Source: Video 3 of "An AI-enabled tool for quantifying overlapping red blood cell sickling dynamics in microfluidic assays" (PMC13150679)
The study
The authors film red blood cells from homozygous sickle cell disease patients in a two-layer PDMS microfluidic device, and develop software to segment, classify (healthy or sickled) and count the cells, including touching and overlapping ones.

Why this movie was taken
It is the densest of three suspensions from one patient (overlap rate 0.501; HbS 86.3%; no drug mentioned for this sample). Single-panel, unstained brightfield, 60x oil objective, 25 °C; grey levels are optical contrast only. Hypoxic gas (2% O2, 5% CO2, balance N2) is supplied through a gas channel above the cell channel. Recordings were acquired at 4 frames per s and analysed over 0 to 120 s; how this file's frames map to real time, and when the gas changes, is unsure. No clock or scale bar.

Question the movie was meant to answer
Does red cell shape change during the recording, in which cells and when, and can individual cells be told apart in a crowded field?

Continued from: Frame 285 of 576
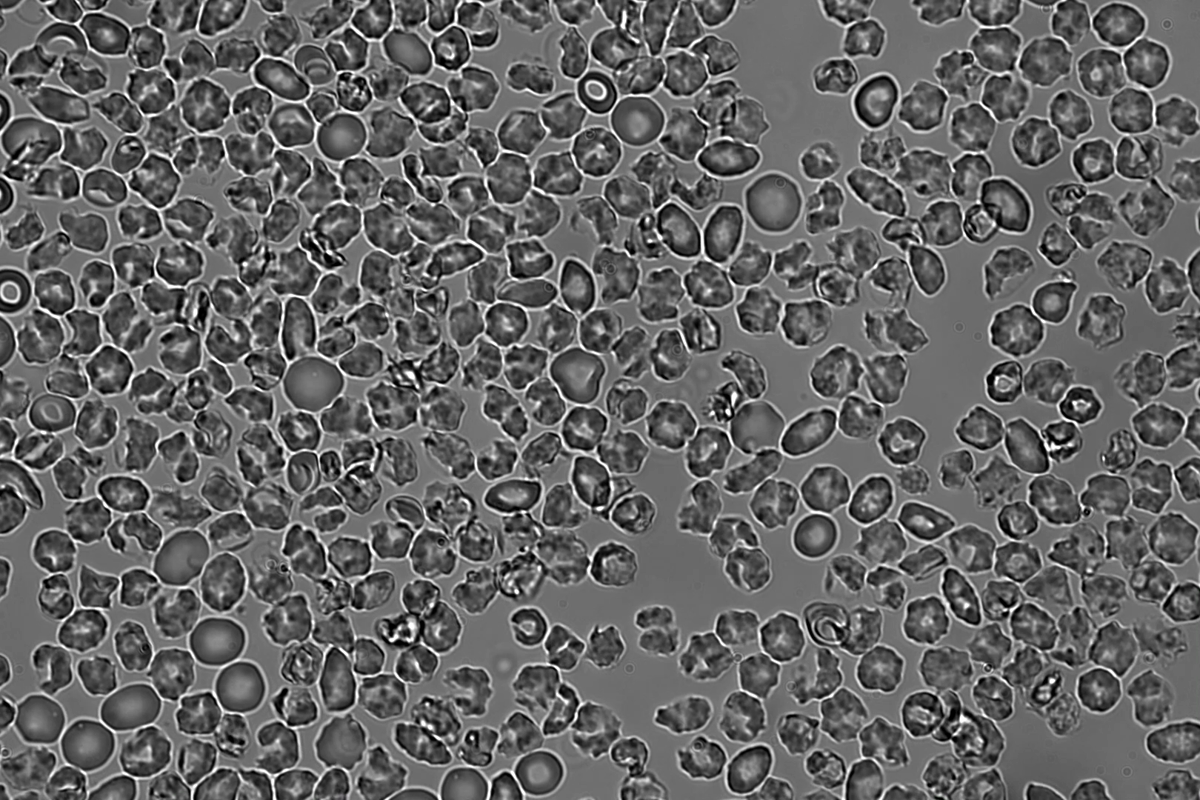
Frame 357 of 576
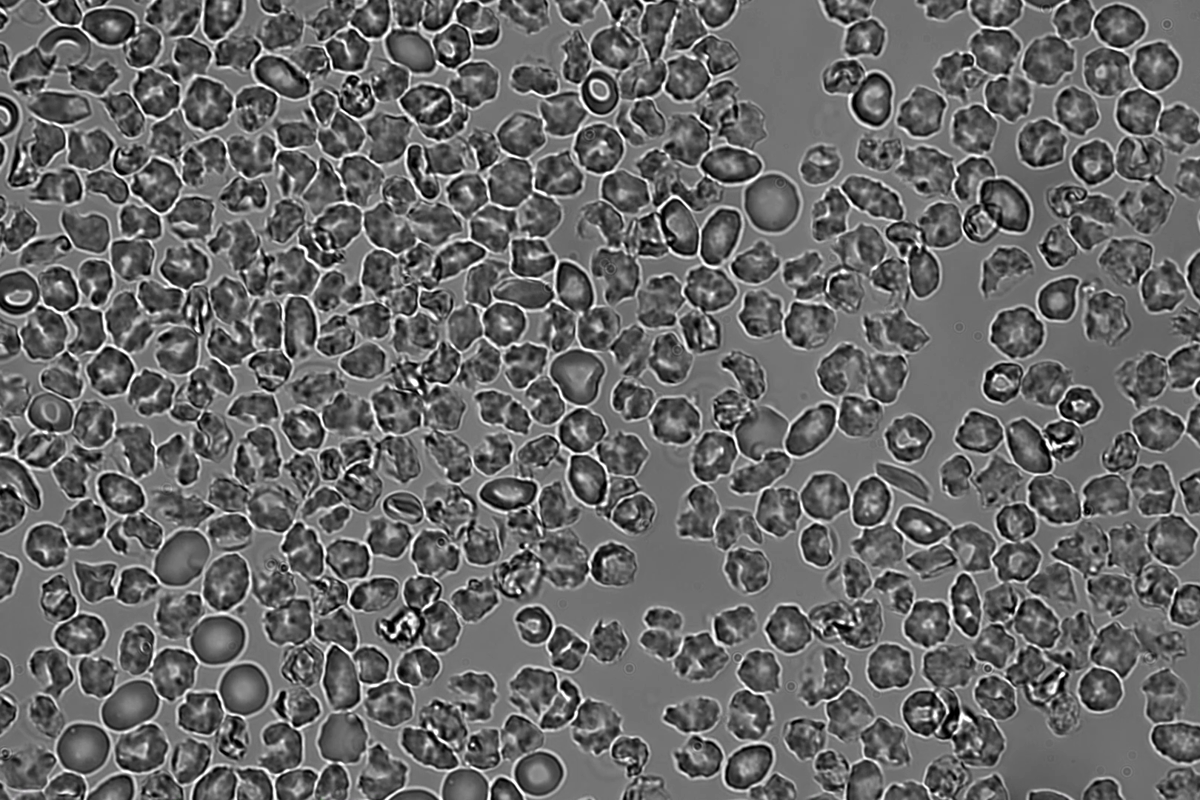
The sickling wave has slowed to a trickle of late conversions among the largest discs, confirming that several were still waiting to nucleate when the last note was written. Two big round cells in the sheet stay smooth for about half the interval, then gain an uneven pale patch inside a still-rounded outline, and soon collapse into mottled, irregular shapes. HbS fibres probably fill the cytoplasm first, and the membrane buckles as the gel stiffens.

A different outcome appears in the looser field. A small spiny cell draws out into a slender, smooth, slightly curved rod about twice as long as the original, losing its spines within some 40 frames. Its HbS fibres have probably aligned into one bundle that pulls the membrane taut. This is the classic elongated sickle, rare here among knobbly cells, and its gradual formation would fit few nucleation sites.

The survivors include the disc beside the gap and a loose group in the far corner. These may have dilute haemoglobin or more HbF, or may simply be slower to lose oxygen. The notched cell at the sheet's edge deepens its indentation slightly but stays unmottled, so no gel is evident. No sickled cell clearly recovers.

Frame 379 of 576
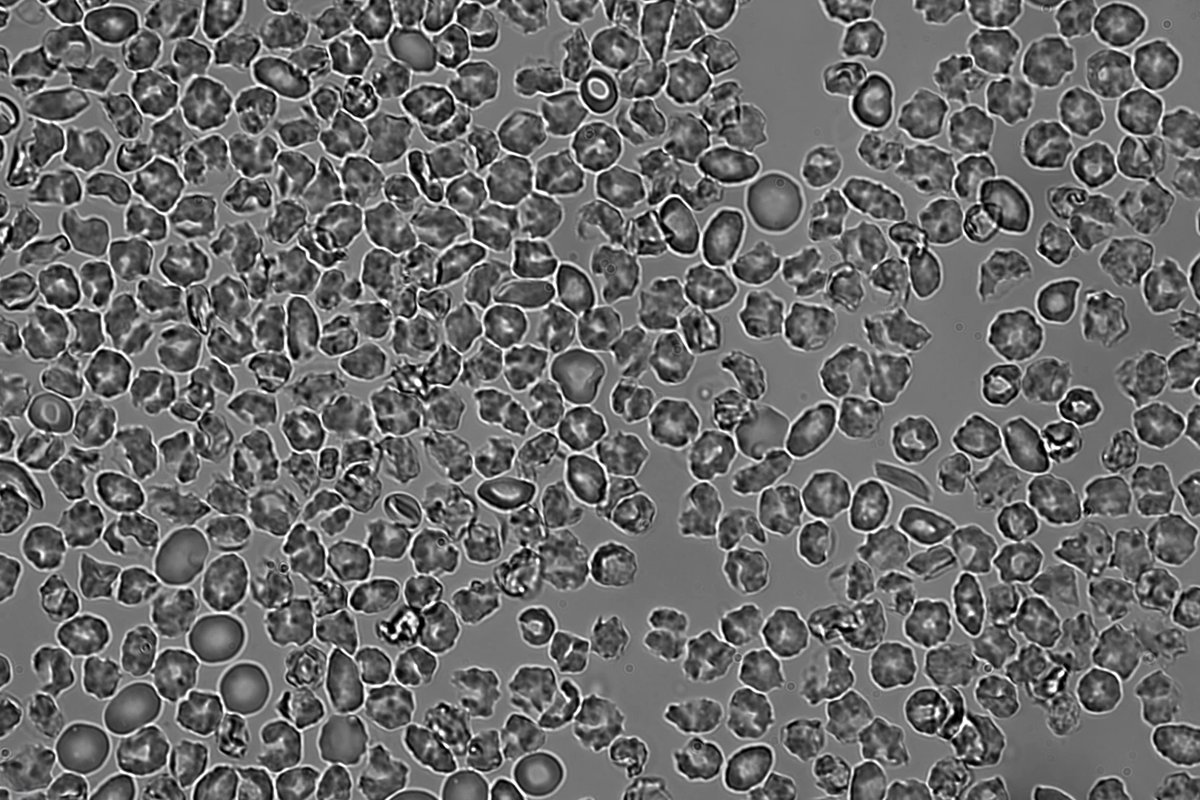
Sickling is close to a plateau, with only isolated late conversions among cells that had kept soft, dished membranes. A deeply dimpled cell at the sheet's outer margin keeps its smooth rim and bright crescent for about the first third of the interval. It then loses both within a few frames and stays mottled, as expected when a long nucleation delay ends in rapid HbS fibre growth. A second dimpled cell, near the top of the sheet, gains a patchy lobe at one side in the second half of the interval and its crescent becomes distorted, so it is probably converting from that side. Late conversion is therefore not confined to the largest discs, and a nearby ring-dimpled cell still persists.

The big smooth discs beside the gap and in the far corner all hold. Their long survival beside gelled neighbours strengthens the case for intrinsic protection by dilute haemoglobin or HbF, though slower nucleation remains possible. The notched cell at the sheet's edge also stays unmottled. No sickled cell clearly recovers, so I see no sign of reoxygenation.

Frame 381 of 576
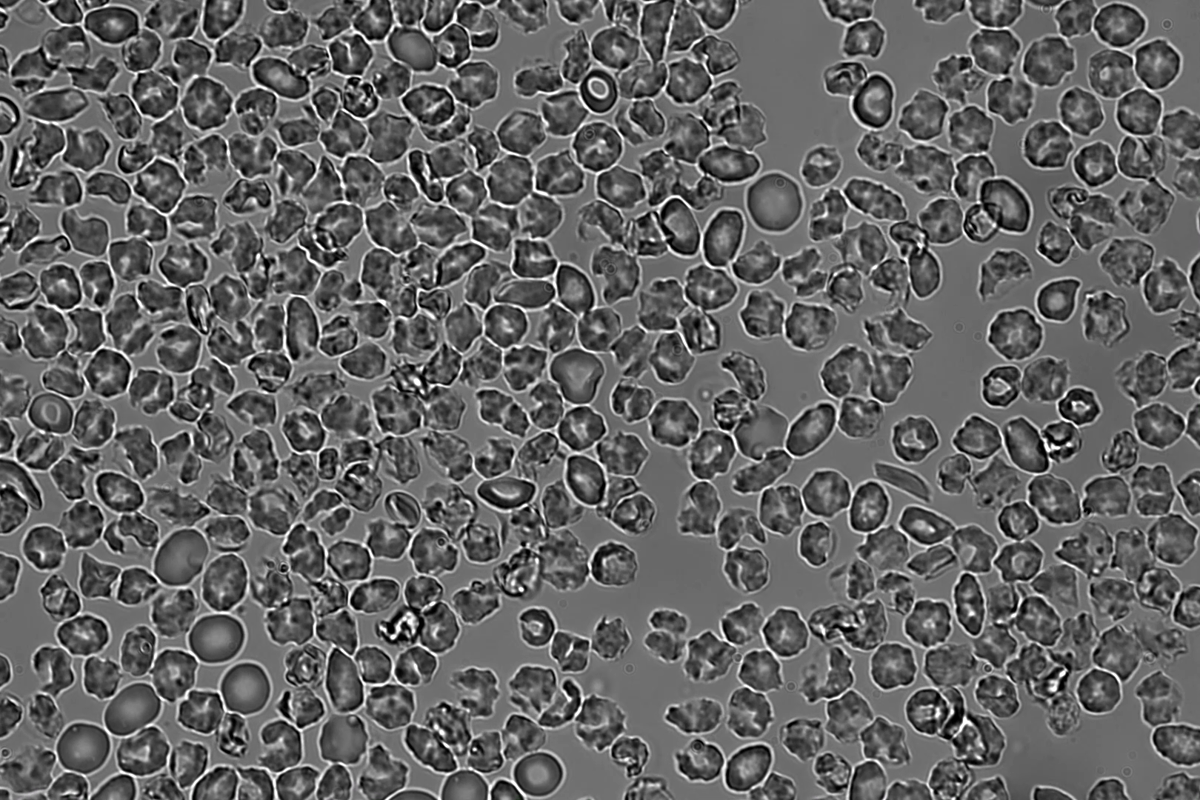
The red cells hold their state over these two frames, and I can identify no new conversion or recovery. Sickled cells keep the same scalloped edges and internal mottling, consistent with HbS gels that continue to fix their shapes under low oxygen. The large smooth discs beside the gap and in the far corner remain unmarked, and the ring-dimpled cell near the top of the sheet keeps its sharp dimple, so none has visibly polymerised.

One pale, evenly smooth cell at the edge of the gap stays wedged among several mottled neighbours, its outline fitted to theirs. It is probably still soft, and its faint contrast would fit dilute haemoglobin, although thickness and focus also affect contrast.

This stillness fits the near-plateau described in the last note, but the step is too short to show whether the survivors are protected or still waiting to nucleate.

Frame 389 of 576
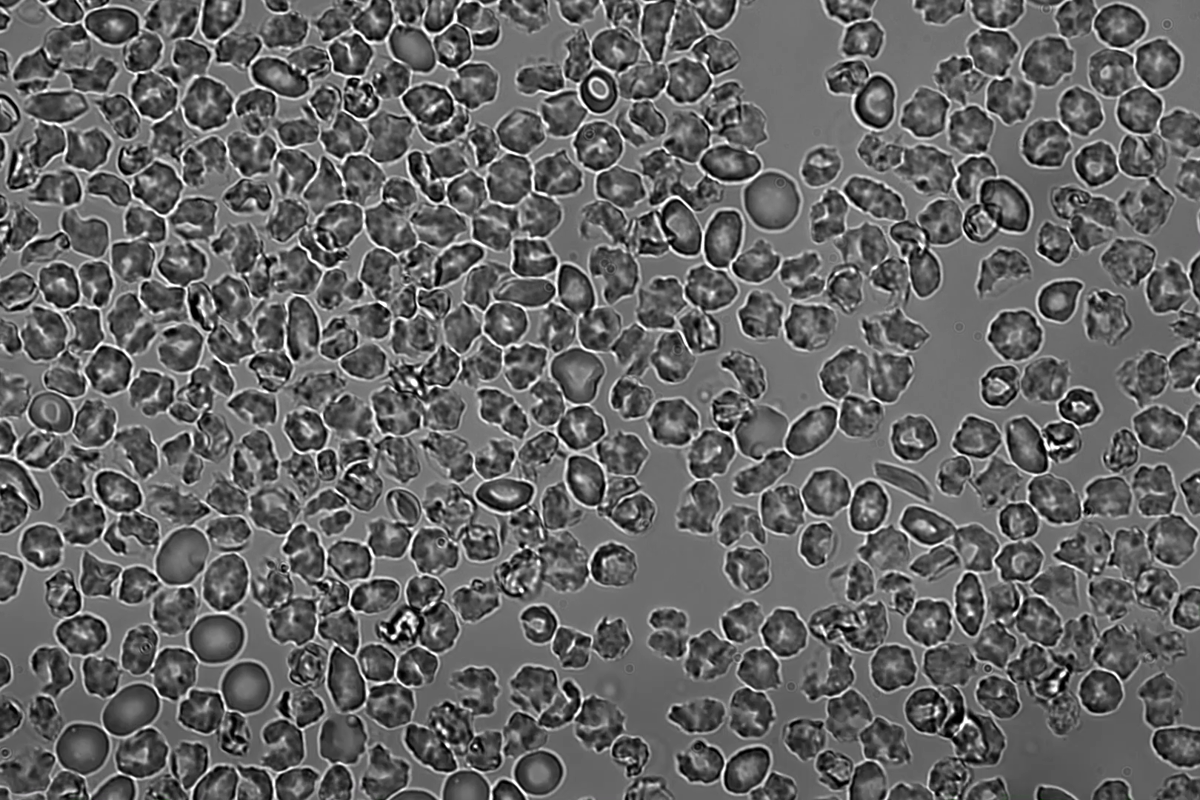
The red cells mostly hold their state over these eight frames, with no completed conversion or recovery that I can identify. One pale cell at the sheet's lower edge, with a gently scalloped outline, becomes slightly more uneven in shading. It may be starting to gel, but it has not mottled. An already mottled cell beside the pale wedged cell shows a small bright spot a little more sharply while its outline stays the same; its HbS gel may still be rearranging, or the cell may have tilted slightly.

The large discs beside the gap and in the far corner stay smooth, as does the pale wedged cell, and the ring-dimpled cell keeps its sharp ring. The notched cell at the sheet's edge keeps its faint, paler three-sided centre without mottling, which fits a soft, folded membrane better than an established gel.

Persistent low oxygen would explain why sickled shapes do not relax, but whether the survivors are protected or merely slow remains open.

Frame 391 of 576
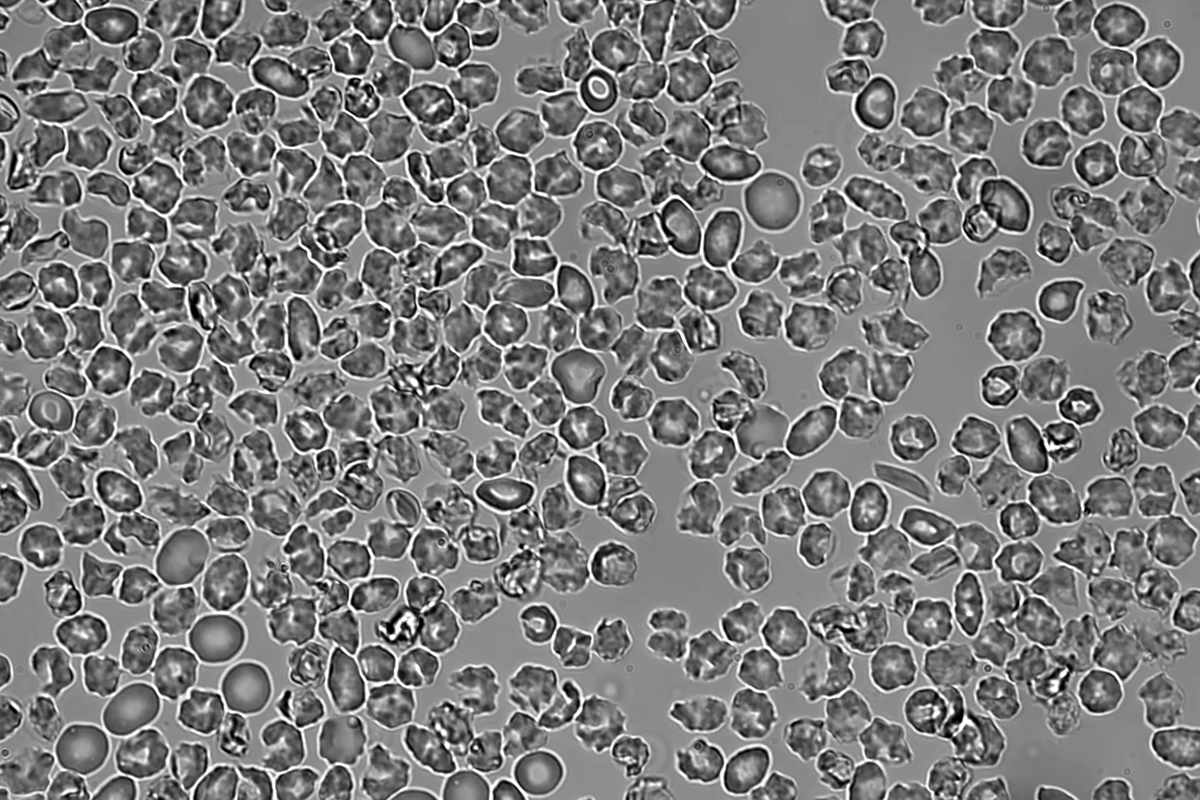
The red cells hold their state over these two frames, and I can identify no completed conversion or recovery. The whole field brightens by about a quarter, including the cell-free medium, so this is a lighting change and not haemoglobin loss or a change in oxygenation.

Sickled cells keep the same lobes and mottling, as expected if HbS gels still hold the membrane in place. The mottled cell beside the pale wedged cell keeps its small bright spot, so that feature is stable and not flicker, though its cause is still uncertain. The large discs beside the gap and in the far corner stay smooth, the ring-dimpled cell keeps its ring, and the notched cell keeps its three-sided pale centre without mottling, which again suggests a soft, folded membrane.

The near-plateau continues, but so short a step cannot separate protected survivors from slow nucleators.

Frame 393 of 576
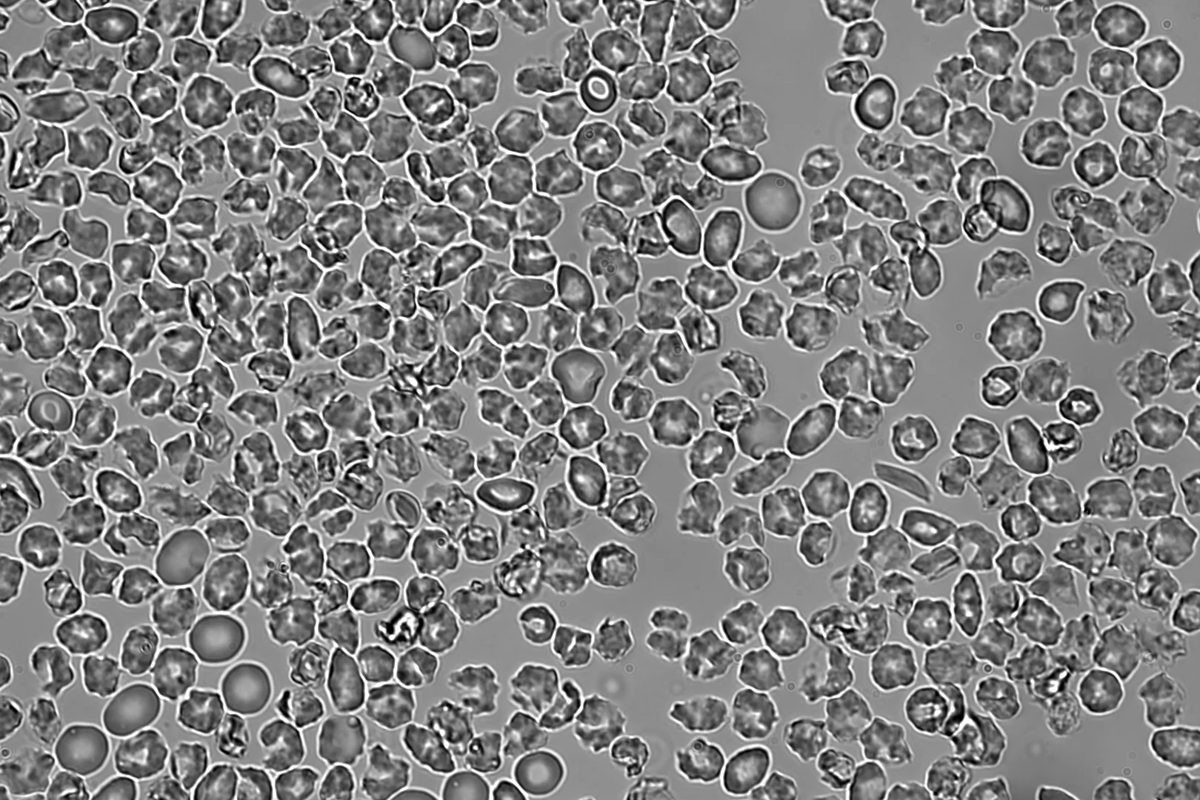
The red cells hold their state over these two frames, and I can identify no new conversion or recovery. Sickled cells keep their lobes and mottling, consistent with HbS gels that still brace the membrane under low oxygen.

The far corner shows the contrast between the two states best: several large discs keep smooth interiors and rounded rims while touching or lying close to fully mottled cells. These neighbours probably share much the same local oxygen, so a difference inside the cells, such as dilute haemoglobin or more HbF, remains the likelier explanation, though slow nucleation is not excluded. One of these discs has a small, faint mark near its contact with a mottled neighbour. The mark does not spread, so it is probably a shallow dent or slight overlap, and I would not call it the start of a gel.

A dimpled cell at the sheet's outer margin also keeps its smooth oval ring, so survival is not limited to the largest discs.

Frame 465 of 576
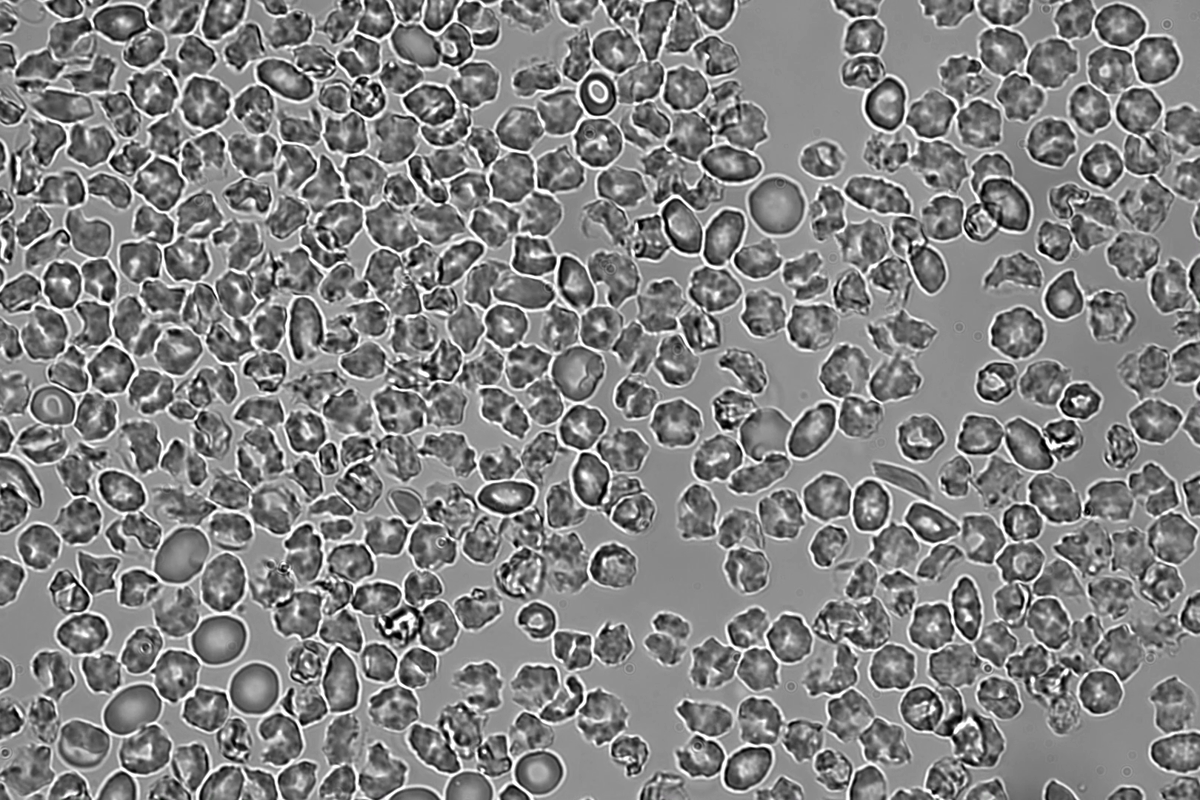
Sickling still trickles on among the last pale cells. A pale, scallop-edged cell at the lower edge of the sheet turns mottled in roughly the first quarter of the interval and then collapses into a smaller, ragged shape. One of the big survivors in the far corner follows much later: it stays smooth for about three quarters of the interval, then gains an uneven pale patch inside a still-rounded rim, the path earlier late converters took before buckling. It was therefore at least partly a slow nucleator, which weakens intrinsic protection as the explanation for every survivor there.

The notched cell at the sheet's edge also changes. A curved fold opens across its notch, the notch fills out, and a small crumpled patch lies behind the fold while the rest of the cell stays smooth. HbS polymer may be growing locally, or a folded membrane may be springing out; spreading mottling would favour the first.

The other large corner discs, the disc beside the gap, the pale wedged cell and the ring-dimpled cells hold. Sickled cells keep their distorted shapes, with no clear recovery, consistent with continued low oxygen.

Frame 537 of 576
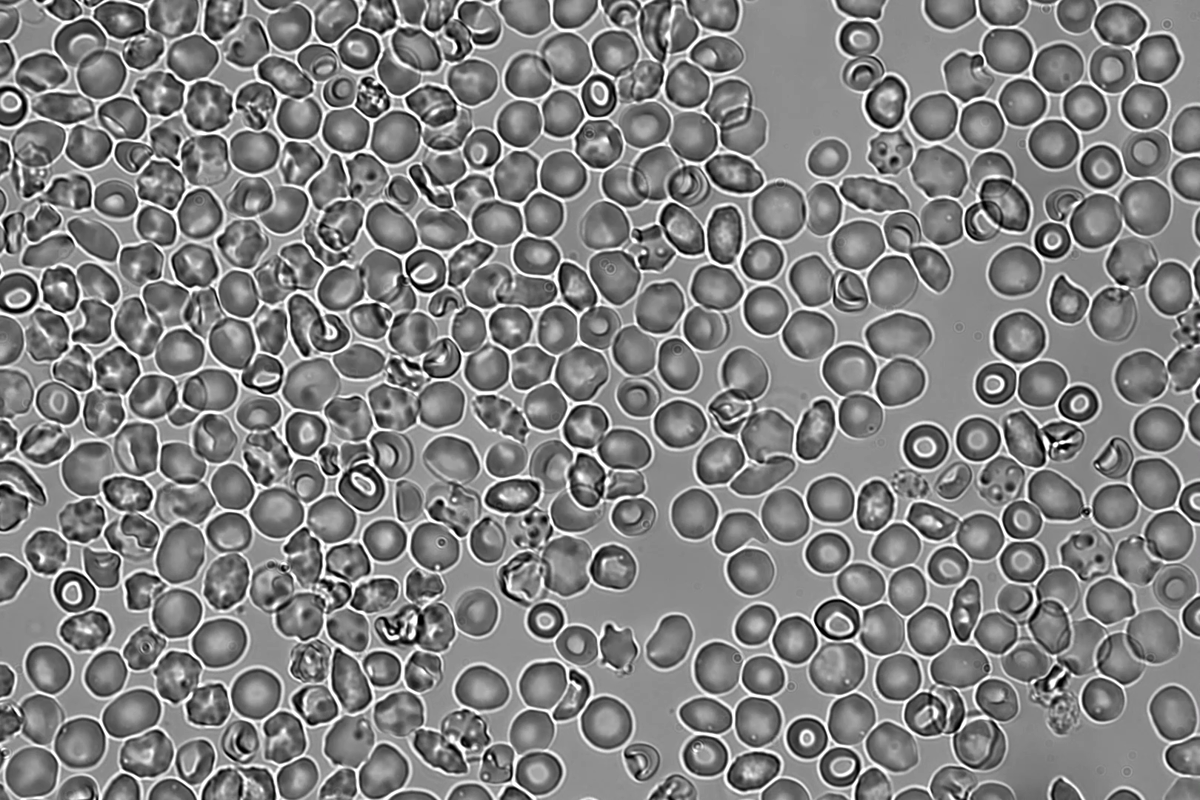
Sickling reverses abruptly: HbS fibres are probably melting as oxygen returns. The cells stay distorted for about the first two thirds of the interval, and another large far-corner disc still gels. Then most cells in the looser field round up and lose their mottling, and recovery sweeps into the packed sheet, where many cells remain mottled. The regional order repeats that of sickling, supporting slower oxygen exchange in the sheet, where crowded haemoglobin must be refilled, though uneven gas delivery remains possible. The looser field recovers in about 20 frames, against some 120 to sickle, as expected if melting needs no nucleation.

Within a region the order of cells is reversed: those that sickled first tend to recover last. The disc beside the gap that led the first wave stays mottled after its neighbours are smooth. Denser haemoglobin would explain both, since it nucleates sooner and melts later.

Relaxed cells spread, press together and regain discs, dimples or cups, so most membranes kept their elasticity. The slender rod shortens back into a small spiny cell, so its spines belong to the membrane, not the gel. An elongated cell beside the gap likewise regains the lumpy outline it had at the start.

